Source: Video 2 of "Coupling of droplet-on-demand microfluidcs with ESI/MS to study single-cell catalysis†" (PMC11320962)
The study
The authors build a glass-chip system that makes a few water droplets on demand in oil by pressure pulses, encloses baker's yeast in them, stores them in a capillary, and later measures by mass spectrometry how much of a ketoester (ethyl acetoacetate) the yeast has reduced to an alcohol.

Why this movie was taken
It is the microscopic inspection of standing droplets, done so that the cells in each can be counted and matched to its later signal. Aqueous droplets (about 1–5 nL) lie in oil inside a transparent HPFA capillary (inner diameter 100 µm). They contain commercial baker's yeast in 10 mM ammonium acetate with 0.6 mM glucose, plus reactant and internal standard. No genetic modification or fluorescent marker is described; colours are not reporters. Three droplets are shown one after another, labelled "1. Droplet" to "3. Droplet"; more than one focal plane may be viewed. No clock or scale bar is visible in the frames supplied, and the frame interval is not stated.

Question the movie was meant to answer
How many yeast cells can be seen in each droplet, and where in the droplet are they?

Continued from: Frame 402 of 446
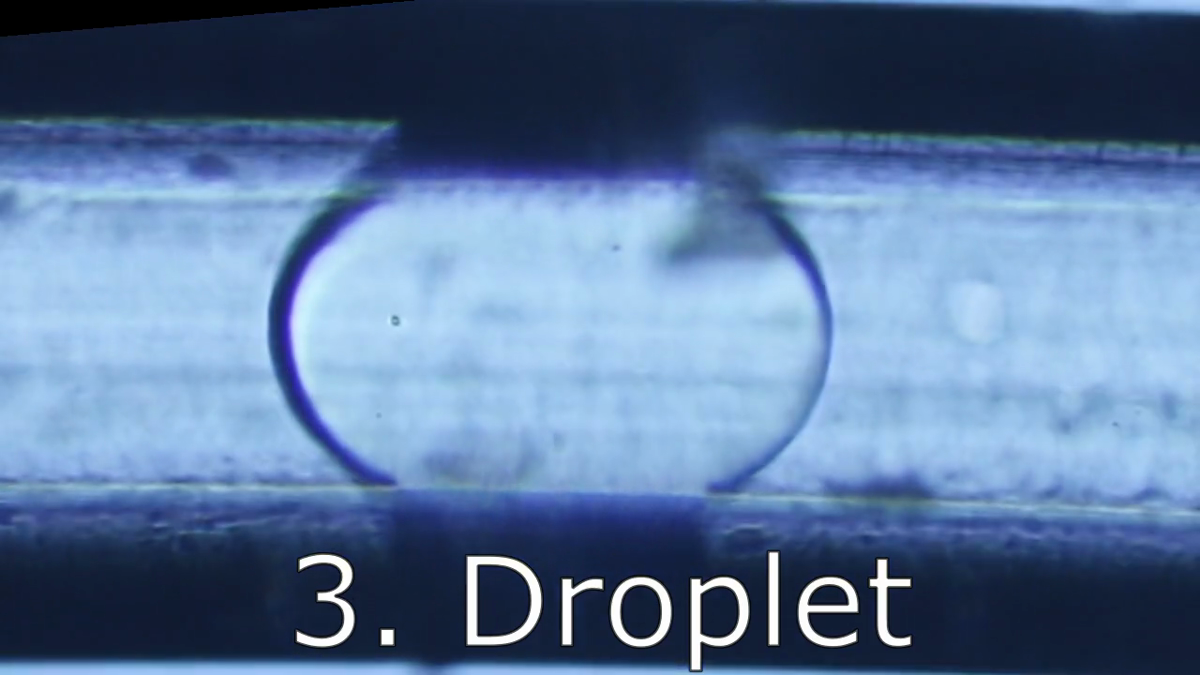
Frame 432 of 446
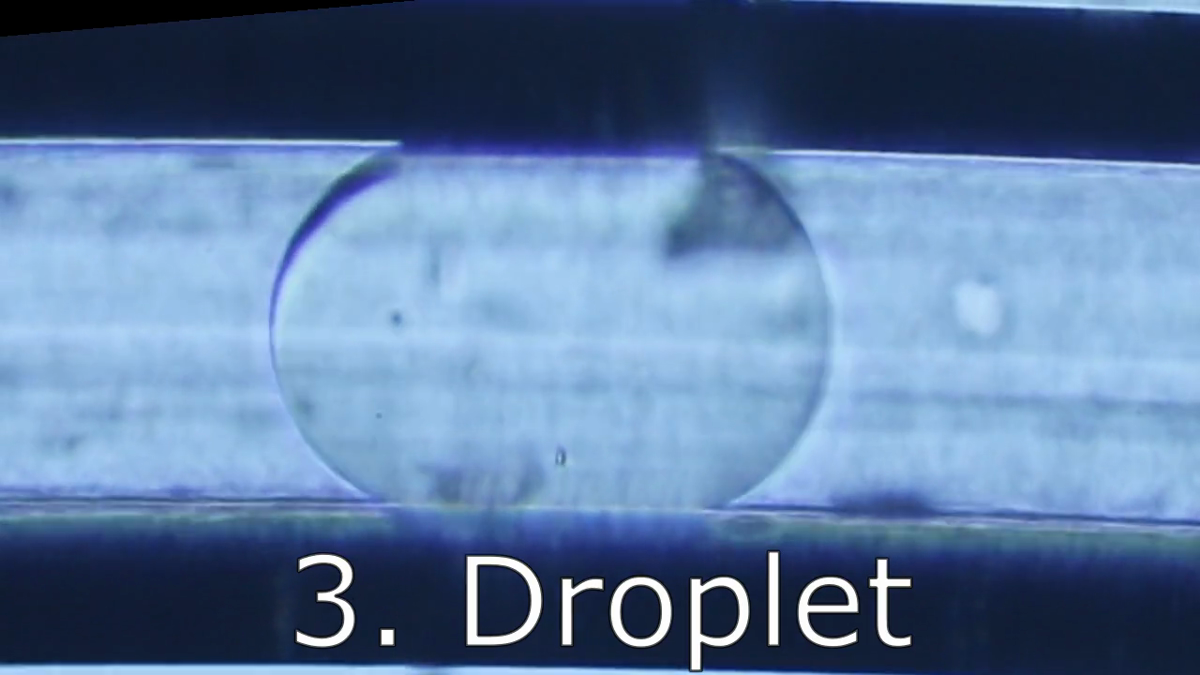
The yeast in droplet 3 still appear to rest in place: the focal plane slows to a stop, pauses for about ten frames and then returns, and the cells' appearances run in reverse. The oval near the lower wall re-emerges where it was lost, first as a narrow, bright-centred streak and then as a compact body about 4–5 µm long. One stationary, refractile yeast explains this better than a new arrival, and the changing outline again argues against reading its elongation as a bud.

The oval shifts about 4 µm toward the lower wall, as does the droplet's edge, while the fading speck above the axis moves about 2 µm the other way, consistent with refraction. The body left of centre keeps its position but loses its pale centre and blurs, placing it at a different depth from the oval.

The spot beside the left interface returns as the dark oil boundary thins, so that rim may have hidden it, but it remains blurred. The count stays at two good candidates plus two uncertain.

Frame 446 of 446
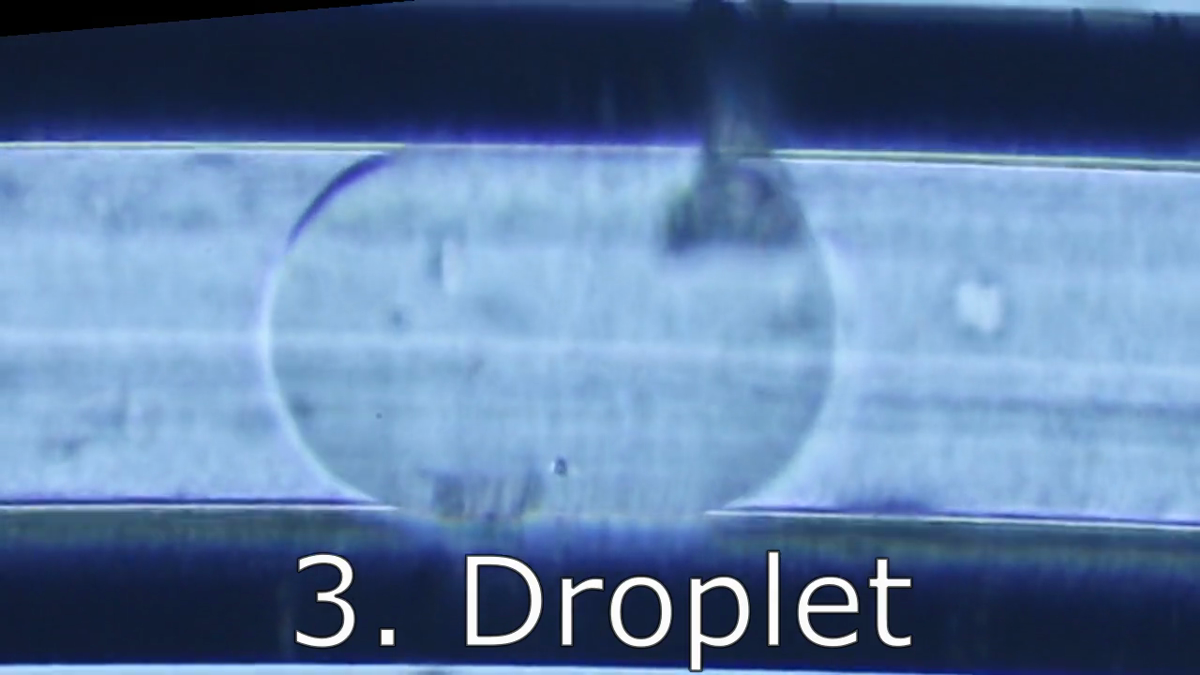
The yeast in droplet 3 stay in place to the end, as the focal plane drifts steadily back toward the dirty capillary wall. The body near the lower wall turns from a narrow, bright-centred streak into a compact body about 4–5 µm across. It shifts about 2–3 µm toward that wall, alongside the droplet's edge and the nearby granular patch, again as refraction predicts. Because it stays visible while the patches sharpen, it probably lies close to the wall, and a wall mark cannot be excluded. The body left of centre blurs without moving, and the spot beside the left interface never resolves.

The final count is two good candidates plus two uncertain, against about seven in droplet 1 and seven to nine in droplet 2. If activity per cell is similar, droplet 3 should make less product. Its few cells should also make cell-to-cell differences more influential, but only mass spectrometry can test either prediction.

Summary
Each droplet is a sealed vessel of about 1 nL in which baker's yeast act as whole-cell catalysts. From other work, ketoester enters the cells, NADPH-dependent reductases convert it to alcohol, and glucose metabolism helps regenerate NADPH. The oil should keep most product with the cells that made it, so cell number helps interpret each signal.

The movie shows droplet 1 in frames 1–215, droplet 2 in frames 216–384 and droplet 3 in frames 385–446; the frame interval is unknown. In each, the yeast stayed in place while the focal plane moved, so different cells came into view. Lost bodies returned to the same places, and opposite shifts followed the droplet's upper and lower edges, which fits refraction better than swimming or sinking. The oil boundaries stayed intact, and no cell visibly divided or burst. These are static inventories of separate vessels, not a time course, and neither viability nor catalysis is visible.

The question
The movie answers this partly. Droplet 1 holds about seven candidate yeast: four toward the left cap and left of centre (frames 1, 215), two near the lower wall and one near the axis (frame 160); all are visible together around frame 200. Droplet 2 holds six clear bodies: two near the axis, two below, one in the right cap and one by the right interface (frames 249, 311). One more lies above the axis (frames 345, 379), and two cap specks could make nine. Droplet 3 has two good candidates, near the lower wall (frame 446) and left of centre (frame 402), plus two uncertain. The authors' own video legend counts three and four cells in two planes of droplet 1, three and six in droplet 2, and two in droplet 3. If no cell is counted in both planes, those totals are seven, nine and two, which would favour the cap specks being cells and the two uncertain bodies in droplet 3 not. Wall marks, dirt and uncalibrated depth keep counts provisional.

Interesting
1. No candidate shows a convincing bud. The yeast may be mostly non-dividing, as expected of commercial yeast in a medium with little usable nutrition. Confidence is low, because small buds could be hidden and lensing distorts shape. Bud counts with a cell-wall stain in a flat chamber, plus a viability dye, would test this.

2. The cells focus at different depths, and several lie near the oil boundary. They may adhere to that interface rather than settle on one floor, which could alter exposure to reactant if some partitions into oil. Different depths are moderately certain; adhesion is a guess. Confocal stacks in an index-matched capillary, before and after turning it over, would test this.

3. Similar volumes contain about two to four or seven to nine candidates. Random encapsulation explains this easily, but clumping or settling before droplet formation could contribute. Three droplets cannot separate these. Counting hundreds against a Poisson distribution, with and without stirring, would; plotting product against count would show whether crowded droplets exhaust glucose.

